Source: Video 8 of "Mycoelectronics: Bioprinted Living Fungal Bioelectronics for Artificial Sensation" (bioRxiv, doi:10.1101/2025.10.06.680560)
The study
The authors print or place living mycelium of the fungus Benniella erionia on soft graphene electrodes, let aerial hyphae grow in ambient air, and test the living network as a temperature sensor, including what happens to it after mechanical damage.

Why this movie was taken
It is cited where the authors examine the mycelium after damage with a razor blade. It films blocks of nutrient medium carrying the fungus, set side by side; whether these particular blocks were cut, and their exact medium (agar or gelatin), is not stated. No stain or fluorescent marker is mentioned; this appears to be ordinary reflected-light video on a dark background. The view changes: it opens with two blocks seen from the side and ends with a closer view, apparently from above. "900 X" is printed in the frames, probably the playback speed-up rather than magnification; no clock is shown. A scale bar is printed, labelled 5 mm in the closer view and unlabelled in the first.

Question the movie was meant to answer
What does the aerial mycelium do over time at the surfaces of the blocks and in the space between them, where, and how fast?

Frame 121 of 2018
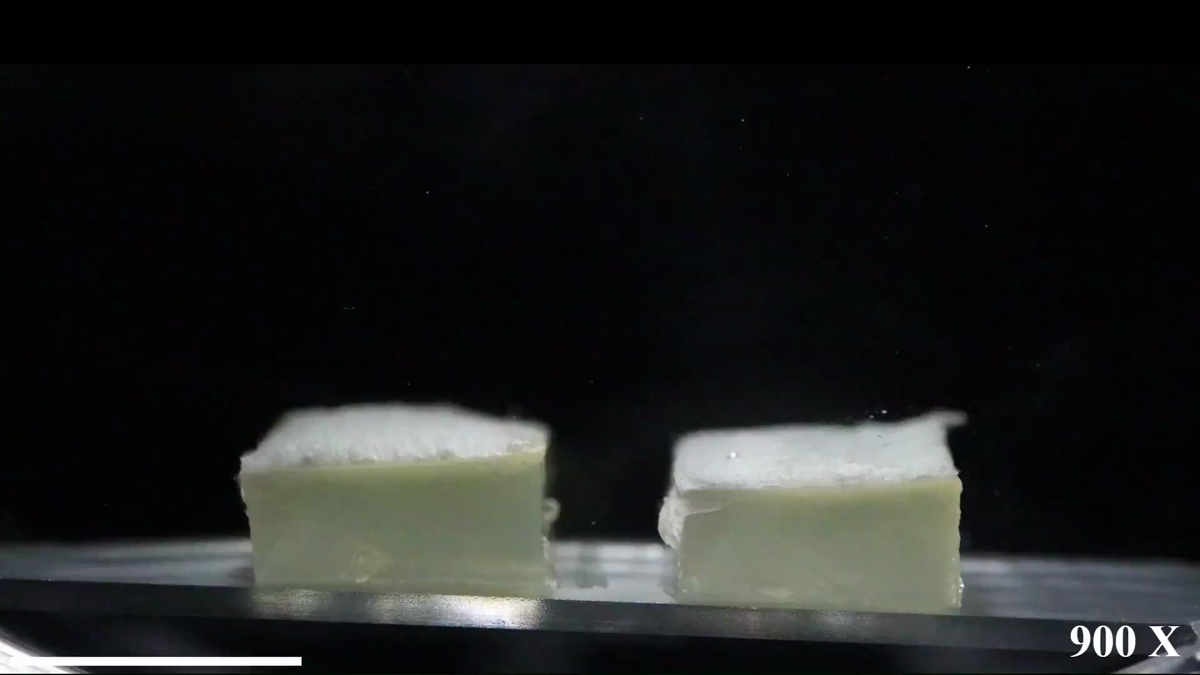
Each block is a food reservoir carrying a living fungal network, and at this point its aerial mycelium is confined almost entirely to the top. Benniella erionia belongs to the Mortierellaceae, whose hyphae are typically tubes with few cross-walls, so cytoplasm and nutrients can move over long distances. Hyphae extend only at their tips, where turgor pushes out new wall supplied by secretory vesicles. Those within the medium absorb water and nutrients and probably feed the aerial hyphae, which have no food source in the air.

A dense white felt covers both tops, white because countless fine hyphae with air between them scatter light. It stops sharply at the upper edges, and the front faces are smooth and almost bare. This suggests the blocks were recently cut from a colonised culture, exposing medium that hyphae have not yet emerged from, though the frame cannot tell us whether hyphae already run inside. Small pale curls on the facing sides could be mycelium or torn medium.

No hyphae visibly cross the air gap. The experiment can now test whether the fungus resumes outgrowth from the bare faces, and whether the two networks reach each other. Contact alone would not prove fusion or electrical continuity.

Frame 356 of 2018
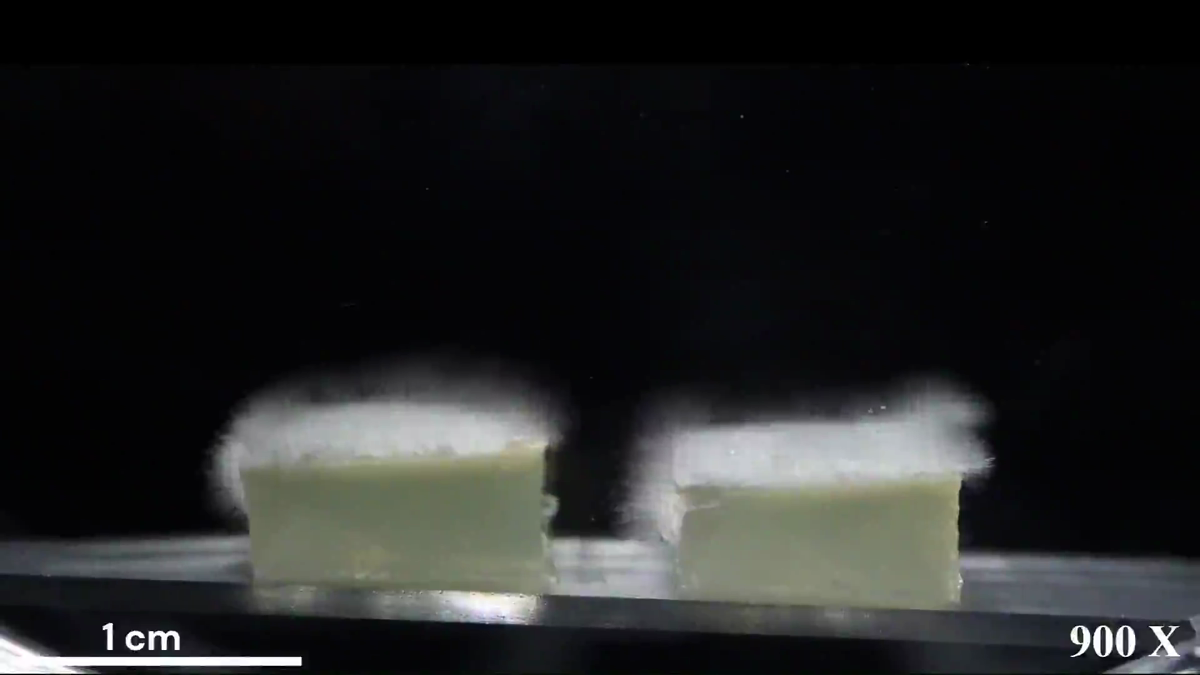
Both networks have resumed aerial growth, but from their existing felt rather than the bare front faces. After little visible change at first, a sparse halo of hyphae spreads up and outward, reaching about 1–1.5 mm beyond the old felt; block edges stay sharp, so this is not defocus. If 900 X is the speed-up and playback is 30 frames per second, this took about two hours, with fronts advancing at roughly 0.5–0.8 mm per hour.

The early lag may reflect recovery from handling, or hyphae too sparse to see. Growth this fast probably relies on many tips drawing water, cytoplasm and wall precursors from hyphae below.

The pale patch on the second block's gap-facing side now sprouts fuzz, so it carried living mycelium; the first block's curl stays unchanged and may be torn medium. Only the second block clearly advances into the gap, which remains unbridged. Outer edges grow too, which argues for general outward growth rather than attraction between blocks.

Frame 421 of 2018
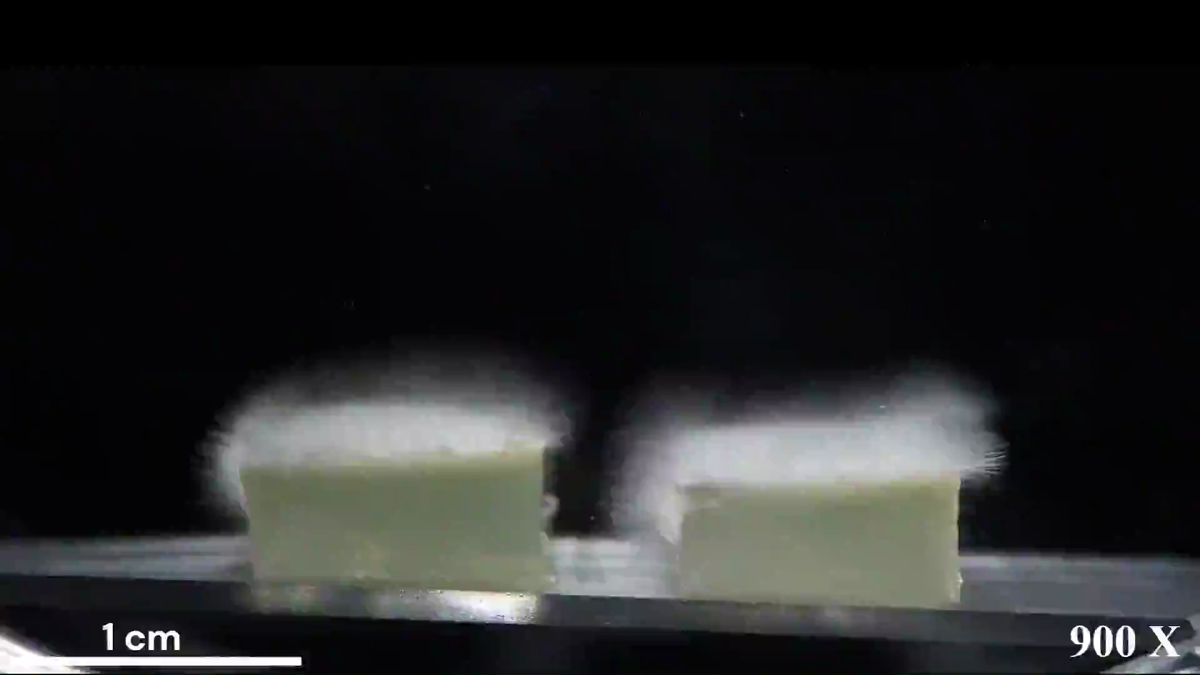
Both networks keep growing steadily outward from the established felt, with no sign of slowing. Over about 32 minutes (at 900 X and 30 frames per second), the sparse fringe gains roughly 0.4–0.6 mm on top and at the sides. That is about 0.7–1.1 mm per hour, similar to or slightly above the earlier estimate, though diffuse edges make this approximate.

On the second block's outer edge, separate hyphae project nearly straight and sideways into the air, as expected of turgor-stiffened tubes extending at their tips. Behind the front the halo also whitens, so more hyphae are filling it, probably through branching and later-emerging tips.

The second block still leads into the gap, and its fringe is starting to veil the torn corner. The first block's upper edge now creeps inward slightly, but its curl stays unchanged. The gap is narrower yet unbridged, and the front faces remain bare. Growth on the outer sides continues too, so nothing here requires attraction between the networks.

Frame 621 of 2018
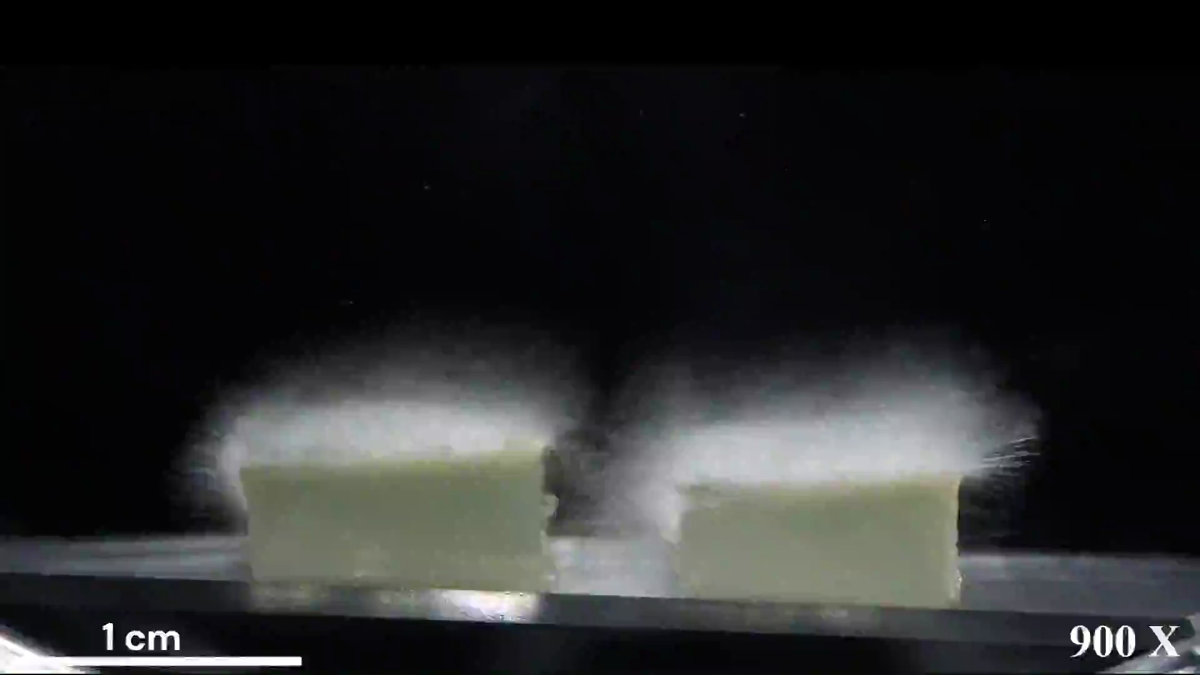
The two networks now appear to meet across the gap, mainly because hyphae from the second block keep extending sideways. Thin, nearly horizontal strands reach toward the first block, and by the end a sparse haze spans the space beside its still-unchanged curl. This side view cannot separate true contact from hyphae passing at different depths, and shows no fusion.

At 900 X and 30 frames per second, about 100 minutes passed, and the two networks no longer keep the same pace. The second block's fronts gain roughly 1.0–1.4 mm above and at its outer side, or 0.6–0.8 mm per hour. The first block's gain only about 0.6–0.7 mm, or 0.4 mm per hour, roughly half its previous rate. Its tips may be short of supply or in drier air, or its newest hyphae may be too sparse to see. The second block also advances on the side away from the gap, so attraction is not required.

The old dense band barely thickens, while the halo lengthens and fills in just outside it, so new mass accumulates in the aerial zone, probably through tip extension and branching. The front faces remain bare. A few faint horizontal fibres also appear beside the second block's outer wall, well below the felt. They may come from that wall or its hidden rear edge, so established felt is the main starting point but perhaps not the only one.

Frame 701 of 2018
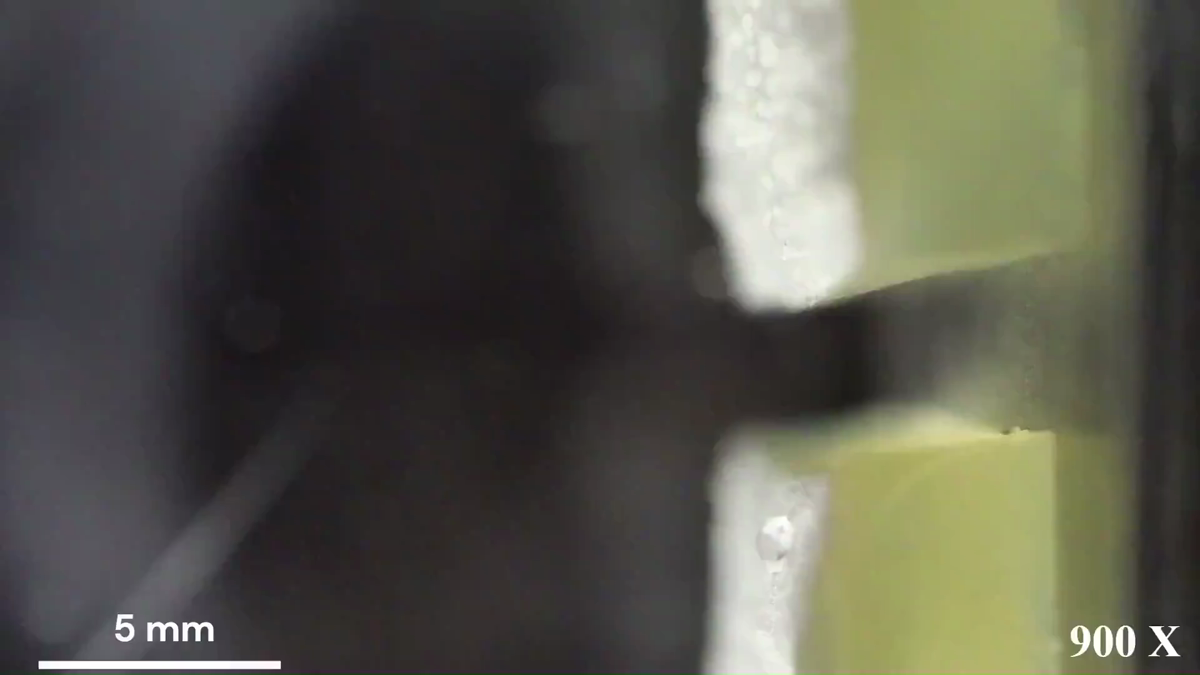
The record restarts here with a separate, closer sequence, so the missing halo does not mean that the aerial hyphae collapsed. A title calls it a side view, so the blocks probably lie turned on their sides in the picture, with felt on the left and the dish on the right. Whether these are the same blocks is unknown.

Both networks are again at a starting state. A compact felt about 2–3 mm thick covers one surface of each block and ends abruptly, with almost no free hyphae beyond it. Its lumpy, glistening texture and rounded bead suggest matted, wet mycelium, perhaps with water droplets or trapped air, whereas the earlier halo was loose and dry-looking.

The block walls facing the gap look clean and nearly bare, as freshly cut medium would. About 2.7 mm of open air separates the felts, and no hyphae visibly cross it. This gives a fresh test of whether outgrowth again starts from established felt, now at a scale where single hyphae might be followed.

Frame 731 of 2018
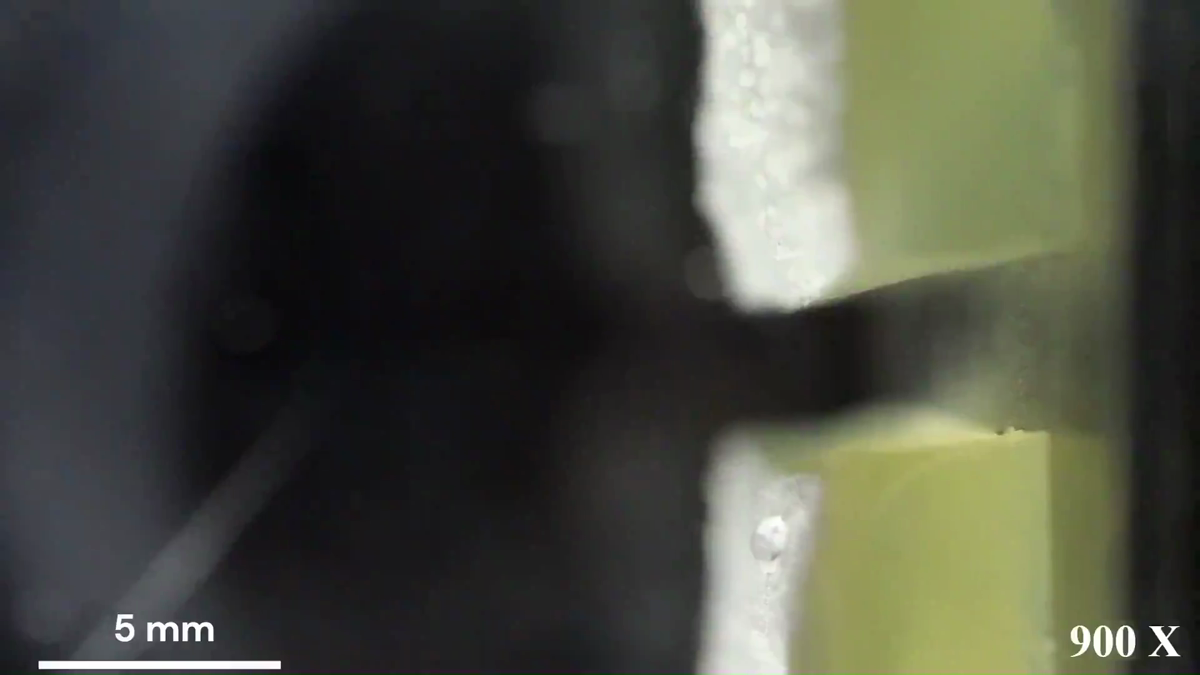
Neither network shows measurable outgrowth yet, so both still appear to be in the quiet phase that also opened the first sequence. The felts keep their thickness and lumpy outline, the bead stays in place on the felt, the facing walls remain bare and no hyphae enter the gap. Felt and medium slide sideways together by about 0.1 mm, which is movement of the sample or view rather than an advancing front.

The interval is only about 15 minutes if 900 X and 30 frames per second hold. At the 0.4–0.8 mm per hour seen late in the first sequence, hyphae would have gained only about 0.1–0.2 mm, and a sparse fringe that short could easily be missed here. The fungus may therefore be paused, perhaps re-establishing turgor and forming new tips after handling, or already extending below what this video resolves. The unchanged felt does show that it is not collapsing or visibly drying out over this time.

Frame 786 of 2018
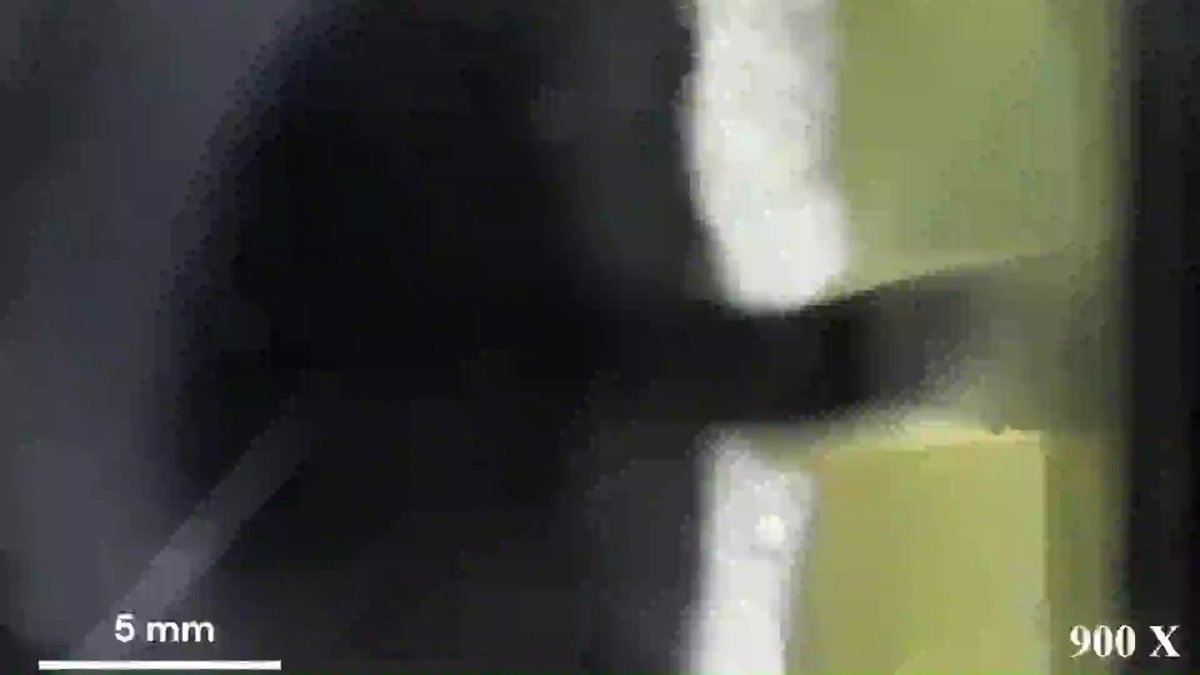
Both networks are now leaving their quiet phase, as the first aerial hyphae rise from the free outer surfaces of the felts. Fine fibres stand off the upper felt about 30 minutes after this sequence began, if 900 X and 30 frames per second hold. By the end of the interval both fronts have gained roughly 0.2–0.3 mm in 27 minutes, or about 0.5 mm per hour, once the slow sideways slide that felt and medium share is allowed for.

The lag therefore lasted about half an hour rather than the whole record so far, although very sparse hyphae may have started sooner. Cells may have been rebuilding turgor and tip machinery, or surface water may have delayed emergence into air. The new fringe is patchy, as expected if some spots regain growing tips first.

The sudden smoothing of the felt and bead at the end is compression, since both kept their texture until just before. The facing walls stay bare and the gap remains unbridged.

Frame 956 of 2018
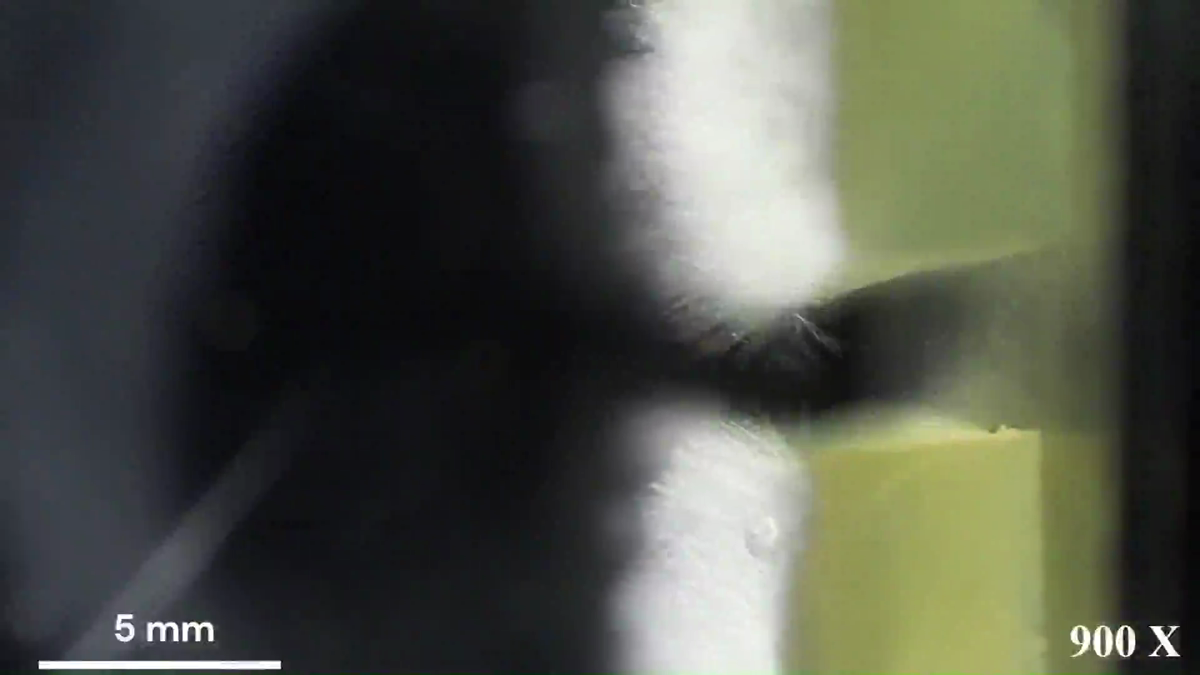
Both networks are now well past their quiet phase and are building new aerial mycelium steadily from the established felt. Over roughly 85 minutes, if 900 X and 30 frames per second hold, their free outer surfaces advance about 1.4–1.5 mm, or just over 1.0 mm per hour. That is somewhat faster than most of the first sequence, where fronts made about 0.4–1.1 mm per hour, though diffuse edges make the comparison approximate.

The bead stays fixed relative to the medium while the outer edge moves away from it, so the felt is adding hyphae at its front rather than swelling. Fine fibres pointing outward replace the lumpy surface, and the new layer whitens quickly, probably because many tips extend together and branch behind the front.

At the gap, straight hyphae fan up to about 1 mm from the upper felt, and shorter ones leave the lower felt's corner. The opening between them narrows but remains unbridged. The medium walls stay bare, so outgrowth again starts from felt. Similar growth away from the gap gives no sign of mutual attraction.

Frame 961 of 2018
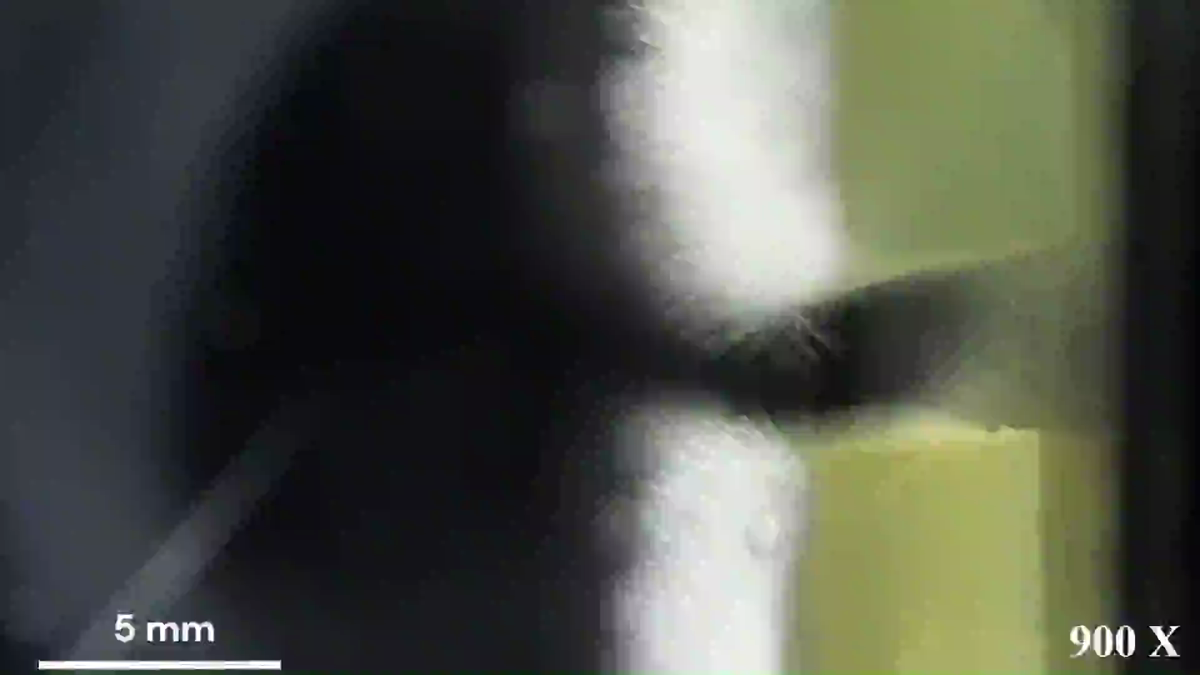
Both networks are probably still extending, but this interval is too short to show it. Five frames amount to about 2.5 minutes if 900 X and 30 frames per second hold. At the previous rate of just over 1.0 mm per hour, hyphal tips would add only about 0.04 mm, roughly the blur of the felt's edge. Accordingly, the outer fronts, the bead and the gap between the felts keep their positions.

The hyphae fanning from the upper felt look fainter and less numerous, but the whole picture has become blockier, so this is compression and not retraction or collapse. The clearest strands keep the same slanting direction, as expected of hyphae held stiff by turgor.

A faint strand now seems to stand off the lower felt's gap-facing corner. It could be a hypha newly grown or swung into view, but one so thin needs later frames to confirm it. No hypha visibly bridges the gap, and the medium walls remain bare.

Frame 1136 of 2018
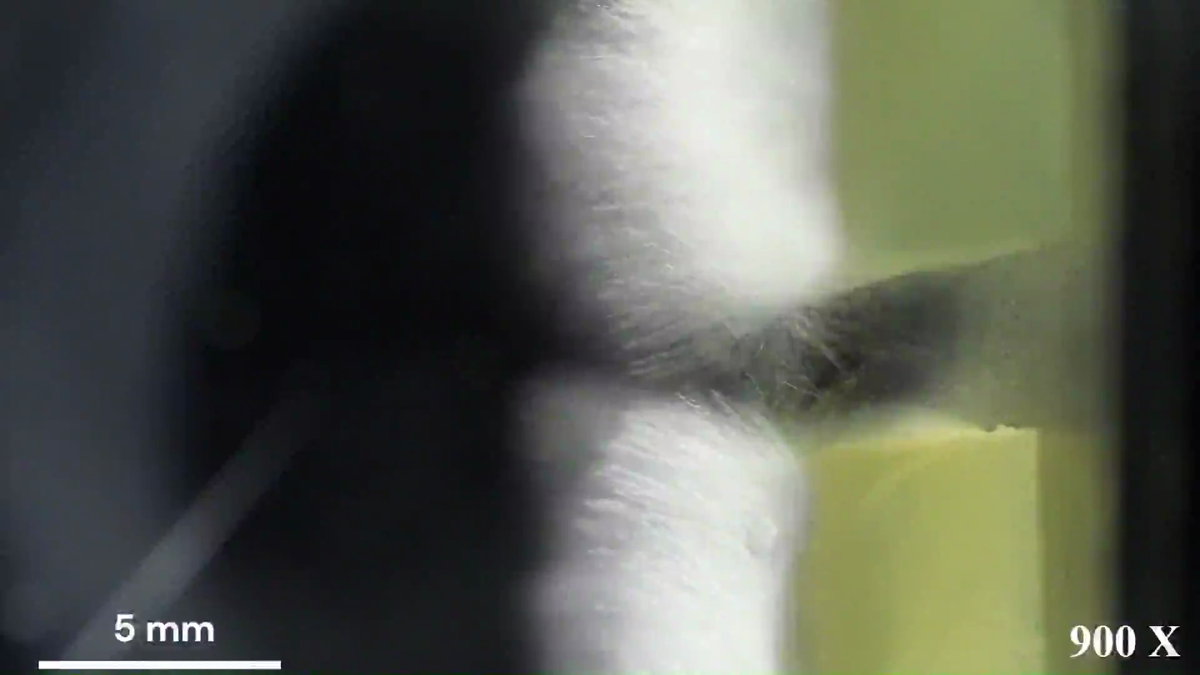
Both networks keep building aerial mycelium at a near-constant pace, and their outer layers now converge across the gap. Over about 87 minutes (900 X, 30 frames per second), the free surfaces advance roughly 1.5–1.7 mm, or 1.0–1.2 mm per hour, with no sign that supply from the medium is limiting. The bead stays in place while fibres beyond it lengthen, again showing growth at the front.

The hyphae remain straight and ordered, pointing outward from the felt and splaying at its edges. The finest visible fibres may be bundles, since single hyphae are typically only micrometres wide. The upper felt's fan thickens and lengthens, while the strand suspected at the lower felt's corner proves real, joined by several others.

By the end the two fringes are within a few tenths of a millimetre and scattered fibres seem to overlap, but depth is ambiguous and contact or fusion is unproven. Ordinary splayed outgrowth could explain this approach, and the facing medium walls remain largely bare.

